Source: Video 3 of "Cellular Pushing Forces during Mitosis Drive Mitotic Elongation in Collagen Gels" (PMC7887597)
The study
The authors embed single MDA-MB-231 human breast cancer cells in type I collagen gels of low, medium or high density (1, 3 or 5 mg/mL), film them through mitosis by confocal microscopy, and track the surrounding fibres.

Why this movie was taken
It is the medium-density example (3 mg/mL) in the comparison of gel densities. Cells were synchronised with thymidine then STLC, released and encapsulated, so that they entered division without time to spread. Left: the cell and gel; green is GFP-alpha-tubulin (microtubules), red is RFP-histone (chromosomes), white is collagen fibres by confocal reflectance. Right: matrix displacement map computed by tracking the fibres (particle image velocimetry), colour for magnitude, black arrows for displacement vectors; black (empty) in the first frame. No colour scale is shown. Frame interval not stated, no clock. Scale bar 10 µm.

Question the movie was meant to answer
Does the collagen around a cell in a medium-density gel move while the cell divides and, if so, where, when and in which direction?

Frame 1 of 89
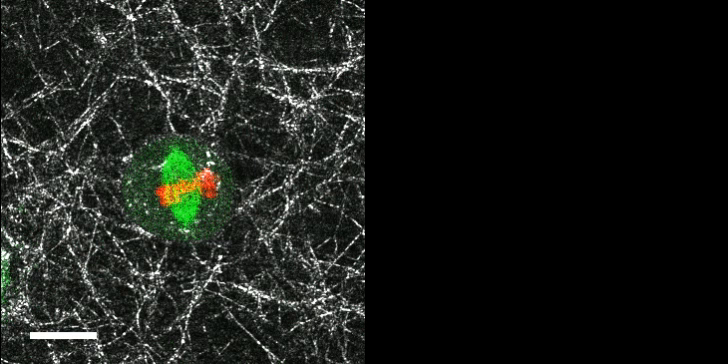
A breast cancer cell is in mitosis, enclosed in a collagen network, with its chromosomes gathered near the middle of a bipolar spindle. The tubulin reporter fills a spindle about 12 µm long, and the histone reporter marks a plate across it, so the cell is at metaphase or just before. STLC blocks the kinesin Eg5 and collapses spindles to a single pole, so the two poles here show recovery from the drug. The plate is bulkier at one end, perhaps from chromosomes still aligning or from a tilted plate.

The cell is nearly spherical, about 17 µm across, with no visible protrusions. In other mitotic cells, cortical actomyosin and osmotic pressure maintain this rounding. At anaphase, the spindle separates the chromatids and the cell elongates along its axis, then a RhoA-driven actomyosin ring constricts the equator.

Fibres run close to the cell surface on several sides, though reflectance cannot show whether they are attached. Elongation could push collagen outward beyond the poles, while furrowing could draw it inward at the equator if the fibres are coupled to the cell. Fibre tracking will test this; the map is still empty, consistent with this frame being the undeformed reference.

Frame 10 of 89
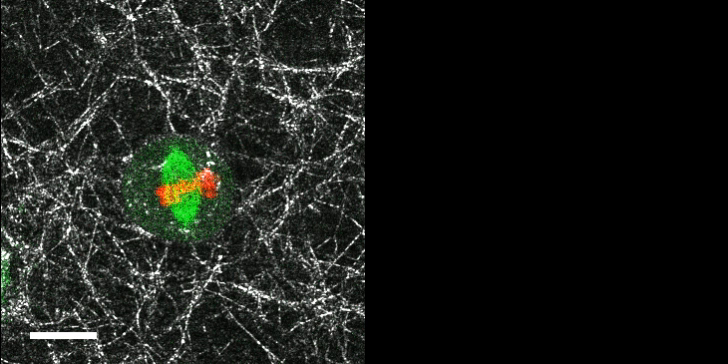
The cell shows no progress through mitosis here: the spindle keeps its length and orientation, the chromosome plate keeps its bulky end, and the cell stays round with the same collagen fibres at its surface. Even the fine speckle within the cell and gel looks unchanged, so the movie is probably holding a single time point. That means the stillness cannot be read as a metaphase delay, an active spindle checkpoint or a mechanically quiet gel. A living spindle would normally show small chromosome movements and shifting tubulin signal even while its overall shape held steady.

The displacement map is still empty, which fits a reference state that has not yet been compared with a later one. Whether the bulky end of the plate is unaligned chromosomes or a tilted plate also remains open, because no chromosome has visibly moved to settle it.

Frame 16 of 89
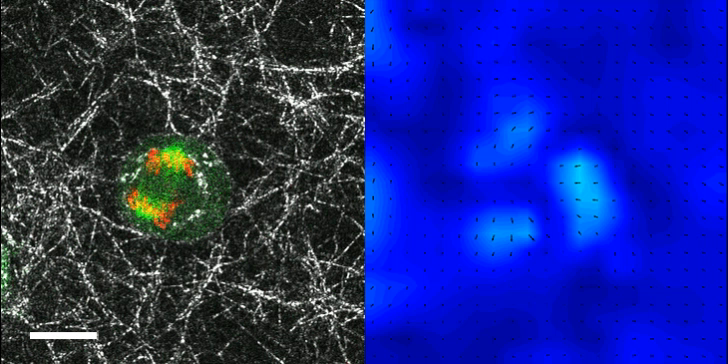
The cell has passed the metaphase-to-anaphase transition: its sister chromatids now form two sets about 7.5 µm apart. With cohesin cleaved by separase, kinetochore fibres probably shortened and drew each set poleward, since tubulin is concentrated at the chromatids and sparse between them. No chromosome visibly lags, so any misaligned ones at the bulky end were probably incorporated. The division axis has also turned by roughly 30°, through spindle rotation or tilt. The cell remains nearly round, with no furrow, so this is anaphase before obvious elongation or cytokinesis.

The matrix has hardly moved yet. The strongest patch on the map points inward on one equatorial flank but is centred about 3 µm inside the cell, among reflective granules, so it is not proof of cortical contraction pulling collagen. Vectors near the lower chromatid set point outward, as a pushing pole would produce, and one fibre touching the cell there has shifted outward by about 0.5 µm. The direction near the upper pole is unclear, and fibres beyond the cell margin have moved less than about 0.1 µm.

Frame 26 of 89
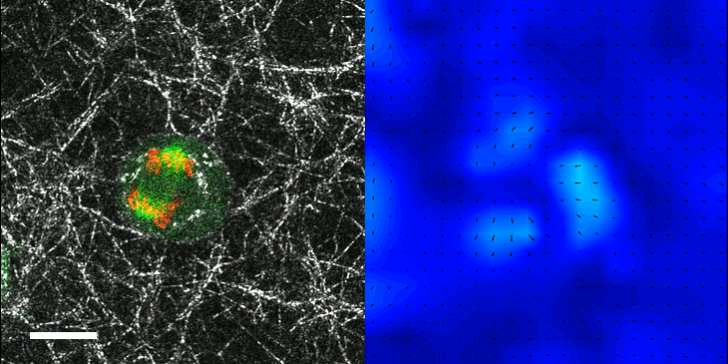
The cell stays in anaphase with no visible progress: its two chromatid sets keep their separation and tilt, tubulin stays concentrated around them, and the cortex shows no elongation or furrow. The image speckle and every displacement vector also repeat, so this is the same time point held on screen, as probably happened at metaphase. The unchanged pattern therefore cannot show that anaphase paused or that the collagen stayed strained.

The strongest inward displacement, on one equatorial flank, overlaps an arc of bright reflective spots just inside the cell margin. Moving organelles could therefore supply part of that signal, making it weaker evidence for the cortex pulling on collagen than the outward vectors at the lower pole, which lie closer to the cell's outer edge. Fibres farther out show much smaller displacement, so any pushing or pulling so far is mostly local to the cell.

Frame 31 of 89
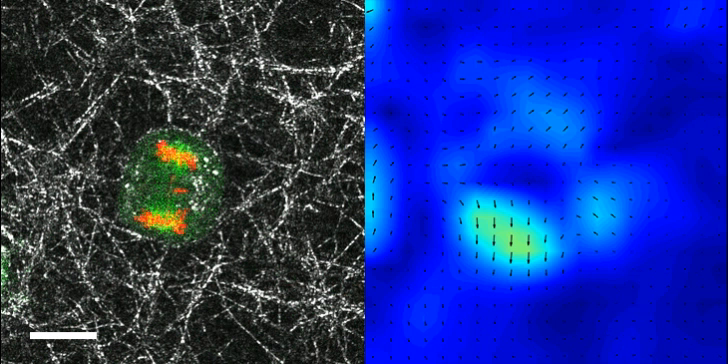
The cell has advanced into later anaphase, with its chromatid sets separating from about 7.5 to 10 µm while it lengthens along the division axis from about 16 to 17.5 µm and narrows across it from about 17 to 15.5 µm. This fits anaphase B, in which midzone microtubule sliding and cortical dynein pulling are known to move the poles apart, although neither motor is visible here. The division axis has turned back by about 10° as the chromatid sets became more central in the cell, so part of the earlier turn was temporary. There is still no clear furrow. Small histone-positive fragments now lie between the sets, so the earlier suggestion that all chromosomes were incorporated needs revising: some chromatin probably lags. Merotelic attachments, common after Eg5-inhibitor washout, could explain this.

The matrix now shows a clearer polarity. Displacement is strongest at the lower pole and points outward, and the fibre touching the cell there has been pushed about 1 µm. Weaker vectors beyond the upper pole also point outward, with fibres moved about 0.1 µm, as expected if elongation pushes collagen. On the flank that narrowed most, the inward patch now lies mostly outside the cell, strengthening the case for real fibre movement as the equator narrows. Part of the lower peak overlaps the cell, so its magnitude may not be purely collagen.

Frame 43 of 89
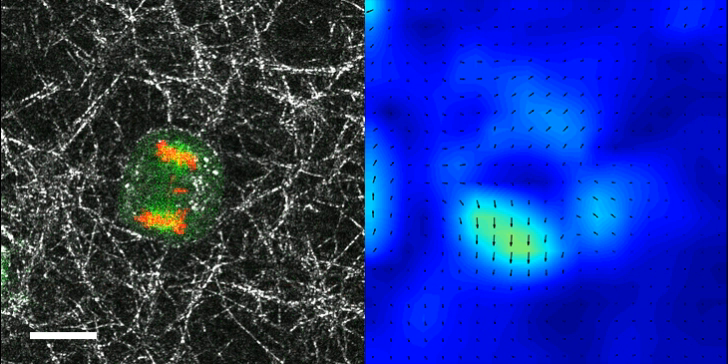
The cell is still in late anaphase with no visible progress: its chromatid sets stay about 10 µm apart, the lagging histone-positive fragments stay between them, and no furrow forms. Reflective granules and displacement vectors repeat too, so this is again one held time point. It cannot show whether the fragments are stuck or whether cytokinesis is delayed.

The held map does show how far the deformation reaches. Outward displacement at the lower pole peaks over the cell margin and fades within about 5 µm beyond it, so that push is absorbed by nearby fibres. The inward patch at the flank is centred just outside the cell, but fibres up to about 10 µm away have moved inward by a similar small amount, about 0.1 µm. A pull along a connected fibre network could carry farther than a push, because thin fibres probably buckle under compression, though tracking also smooths over its window.

A separate patch at the field edge, beyond the opposite flank, lies near tubulin signal that probably belongs to a neighbouring cell. That neighbour, or poor tracking at the border, could explain it, so it should not be credited to this division.

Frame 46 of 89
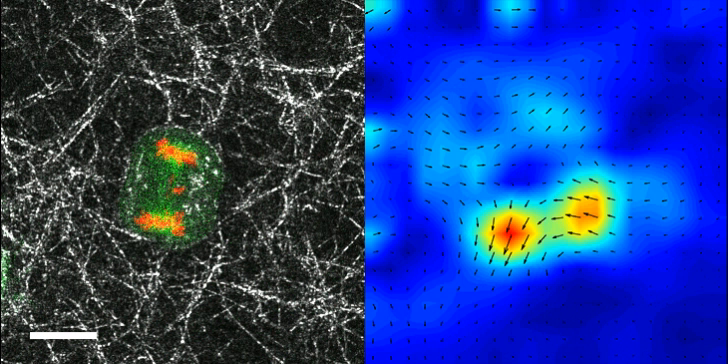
The cell now appears to draw collagen inward on both flanks while still pushing it outward at both poles, as expected when a cell narrows at its equator and lengthens along its axis. Fibres outside the near-equatorial flank have roughly doubled their inward displacement, to about 0.2 µm, with a peak just outside the cell, while weaker vectors on the opposite flank now also point inward, at about 0.1 µm. A sideways shift of the whole cell would not produce opposed flanks and opposed poles together. The cell has lengthened to about 18.5 µm and its equator has narrowed by about 1 µm, so its sides look flatter, but no clear furrow has formed. The pull probably reflects early equatorial actomyosin contraction acting on coupled fibres.

The chromatid sets have separated only slightly further, to about 10.5 µm, with fragments still between them, and tubulin forms faint strands there, perhaps as the central spindle bundles.

Weak inward displacement of about 0.1 µm extends more than 10 µm from the stronger flank. The lower-pole peak lies largely over the cell, so moving granules may still inflate it, but a fibre touching that pole has been pushed outward by more than 1 µm since metaphase, so part of the push is real.

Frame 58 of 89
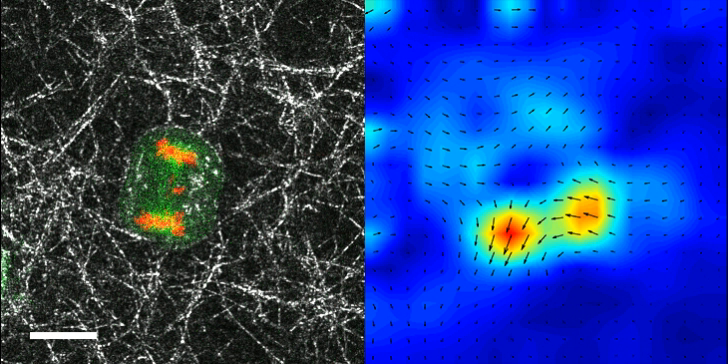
The cell makes no visible progress: its chromatid sets, the fragments between them, its unfurrowed outline and every displacement vector repeat, so this is another held time point. It cannot show whether late anaphase is prolonged or whether the collagen is under sustained load.

The held map does suggest why the deformation is lopsided. Vectors at the two poles point in opposite directions roughly along the tilted division axis, supporting elongation as the source of the push. The inward pull is stronger on one flank because the cell has narrowed unevenly: that flank has retracted by about 1.6 µm since metaphase, while the opposite flank has stayed within about 0.5 µm of its starting place. Uneven contraction, a slight drift of the cell away from the retracting flank, uneven fibre attachment or local gel stiffness could all cause this. The lower-pole peak is harder to trust, because it lies just inside the cell. Apart from the fibre in contact with that pole, fibres beyond it have moved no more than those beyond the upper pole. The vectors also turn smoothly between the two peaks across the cell itself, where moving granules rather than collagen probably supply part of the signal.

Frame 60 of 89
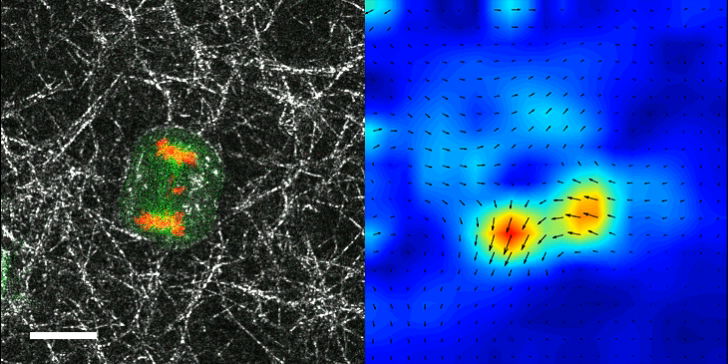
The cell and its collagen show no change: the chromatid sets, the fragments between them, the unfurrowed outline and every displacement vector are the same, so this is still the late-anaphase time point already described. The hold says nothing about whether the chromatin fragments are stuck, whether furrowing is delayed or whether the gel is holding its strain.

The open question is therefore still whether the inward displacement at the flanks comes from equatorial contraction. If it does, a furrow should form between the chromatid sets and the inward pull should strengthen on both flanks. If whole-cell drift supplies much of it, the lopsided pattern could grow without matching ingression.

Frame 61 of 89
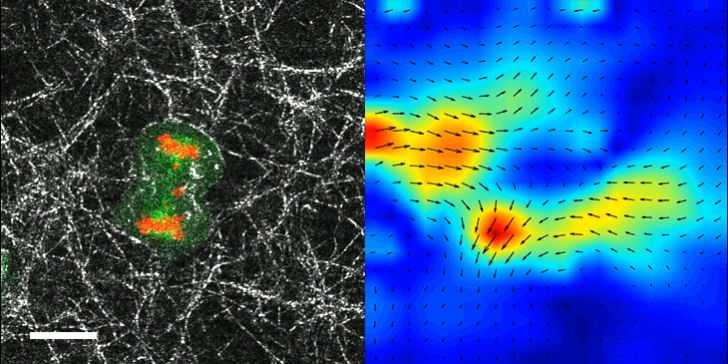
The cell has begun cytokinesis: both flanks now indent between the chromatid sets, narrowing the waist from about 14.5 to 11 µm. A RhoA-driven actomyosin ring probably drives this, though none is labelled. The chromatid sets have separated further, to about 12 µm, and histone-positive fragments remain between them, one close to the furrow plane, where it could obstruct closure or later form a micronucleus. A faint, tubulin-containing bulge has also appeared beyond the lower chromatid set. The polar cortex loses actomyosin during mitotic exit in other cells [PMC8490981], so this is probably a soft pole swelling outward.

The collagen responds as contraction predicts. Inward displacement rises sharply on the previously weak flank, from about 0.1 to 0.3 µm or more, and reaches a similar 0.3 µm on the other, extending about 15 µm from the cell on both sides. These signals lie outside the cell, so granules cannot explain them, and they align roughly with the tilted equator. Fibres are therefore probably coupled to the ingressing surface and transmit its pull. Whole-cell drift now looks minor because both flanks move strongly inward.

Outward displacement persists at both poles: fibres near the upper daughter have moved about 0.2 µm, while the lower peak still overlaps the cell. Fibres near the field edge on the newly responding flank move inward with the rest, so only the extra peak at the very border remains unreliable.

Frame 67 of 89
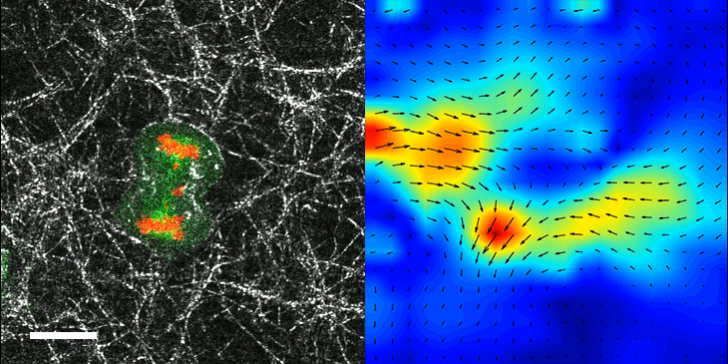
The cell has not advanced: the indented waist, the chromatid sets about 12 µm apart, the fragments between them and every displacement vector stay the same. This is another held time point, so it does not show that the furrow has stalled, that lagging chromatin obstructs it or that the gel sustains its strain.

The held map adds a caution about what drives the collagen. The inward pull on the two flanks is offset: one side peaks level with the upper daughter, while the other runs from the waist toward the lower daughter and merges with the outward peak there. Furrow contraction still best explains the convergence, because the flanks move in opposite directions. The tilt of the division axis, about 11°, sets the equator at a slant in the same sense and could explain part of the offset, but not all of it. A fresh turn of the daughters is unlikely, because the chromatid axis has kept its angle to within about 1° as the furrow formed. Uneven fibre attachment could produce the rest.

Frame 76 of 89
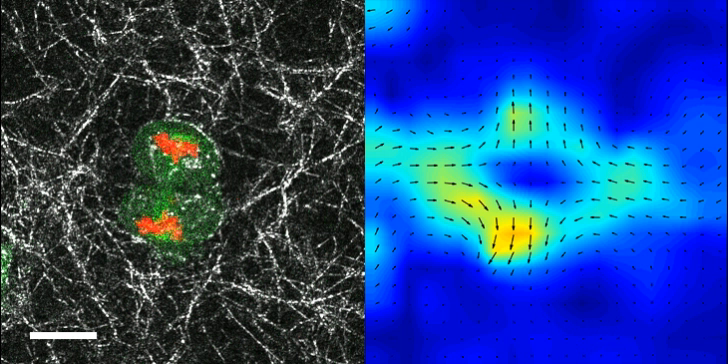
The cell has moved deeper into cytokinesis: two rounded daughters now meet at a cleft that cuts in sharply on one flank but is shallow on the other, where the lower daughter bulges past it. Tubulin signal where they meet has fallen by about a quarter but still forms a column, as expected when the ring compacts the central spindle. Their chromatin sets stay about 12 µm apart. The bright lagging fragments have nearly disappeared, so they probably joined a main set or left the focal plane; the idea that they would block closure is weakened. The bulge beyond the lower chromatin is now broader and ragged, like blebs on a soft polar cortex. Abscission cannot be judged here.

The collagen now shows the clearest push-pull pattern yet. Fibres on both flanks converge most strongly level with the cleft, while vectors at both poles point outward and displacement is minimal between the daughters. The offset between the flanks has largely gone among fibres away from the cell.

Inward displacement is weaker than before on both flanks. Fibres that had been drawn in by about 0.3–0.4 µm have moved back outward by roughly 0.1–0.2 µm, so the gel has partly recoiled while keeping more than half of its inward strain. The lower daughter bulging over the shallow side of the cleft may have relieved the pull there; weaker contraction or loosened coupling could do so too. The signal near the field edge has faded with its neighbours, as recoiling fibres would.

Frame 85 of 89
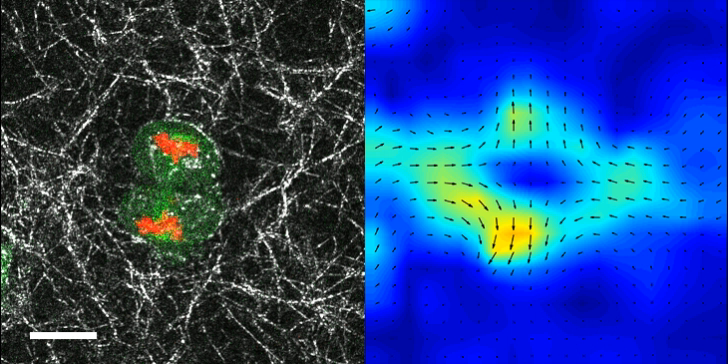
The two daughters show no further progress: their chromatin sets, the cleft, the residual tubulin between them and every displacement vector repeat, so this is another held time point. It cannot show whether the ring has finished closing, whether abscission follows or whether the collagen recoils further.

The held map separates the two poles better. Beyond the upper daughter, outward displacement peaks at the cell margin and continues about 5 µm into the gel. A strand that runs down to that pole has shifted outward by about 0.5 µm, and its visible length has shortened by about 2 µm since metaphase as the cell surface advanced, so collagen is being pushed there. The stronger lower peak lies over the lower daughter's chromatin and fades near its outer edge, so it probably reports partly movement of that daughter's contents. The push on collagen there is narrow but real: a fibre in contact with one side of the pole lies more than 1 µm farther out than at metaphase, while fibres a few micrometres beyond have hardly moved.

On one side the inward vectors near the cell curve toward the lower daughter and merge with its peak, so part of that signal is the daughter's own margin. The inward pull farther out, level with the cleft, remains the best-supported collagen response, because fibres well outside the cell show it on both flanks.

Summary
Cell-shape change during division moved the surrounding collagen. Times are frame numbers only, and long holds leave six distinct time points. Each displacement map shows movement accumulated since metaphase.
- Frame 1: a round cell held a bipolar spindle with its chromosomes at or near a metaphase plate.
- Frame 16: sister chromatids had separated by about 7.5 µm and the division axis had turned about 30°. Collagen outside the cell had hardly moved.
- Frames 31–46: the chromatid sets reached 10–10.5 µm apart, with chromatin fragments between them. The cell lengthened, and narrowed mainly on one flank; displacement pointed outward at the poles and increasingly inward at the flanks.
- Frame 61: a furrow indented both sides, the lower pole bulged, and inward displacement spread about 15 µm into the gel.
- Frame 76: two rounded daughters met at an uneven cleft, and the gel had partly recoiled.

Spindle elongation probably lengthened the cell, while a known but unlabelled actomyosin ring probably pulled coupled fibres inward. Abscission was not seen.

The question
Yes, the collagen moves, and the movie answers this partly. Fibres move inward on both flanks near the equator: about 0.1–0.2 µm and mostly on one side in late anaphase (frames 31–46), 0.3–0.4 µm during furrowing (61), and 0.2–0.3 µm after the cleft forms (76–85). These fibres lie well outside the cell, so this is the firmest result. Outward movement occurs along the division axis. Beyond the upper pole it begins by frame 31, peaks at about 0.2 µm in frame 61 and persists to 85. At the lower pole a fibre touching the cell is pushed more than 1 µm, but the push fades within a few micrometres and the map's peak overlaps the cell, so it may partly track the cell's contents. Without a clock, colour scale or non-dividing control, rates and forces remain unresolved. One cell cannot show how gel density matters.

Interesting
1. Lagging chromatin. Histone-positive fragments lie between the sets in frames 31–61 and are nearly gone by 76. Merotelic attachments after STLC washout could cause this. The fragments are clear; their cause and fate are not. Full z-stacks, kinetochore labels and unsynchronised cells would test it.

2. Inward pull before a visible furrow. Both flanks point inward at frame 46, before clear ingression, while the equator has narrowed by only about 1 µm since frame 31. Early equatorial contraction could already load fibres, or narrowing during elongation could draw them in. An earlier tracking study of cells in collagen reported little matrix deformation during mitosis [PMC4872764], so coupling may vary. Confidence is moderate, because a furrow could lie outside this plane. Faster 3D imaging of myosin or anillin, with RhoA or Ect2 inhibition, would separate these.

3. Turning division axis. The axis rotates by about 30° between frames 1 and 16, turns back by about 10° by frame 31 as the chromatids become more central in the cell, then stays constant within about 1°. Cortical forces or local fibre contacts could orient it, but cell rolling is possible. Confidence in a matrix role is low. Tracking both spindle and cortical markers, with integrin blocking or aligned collagen, would test it.

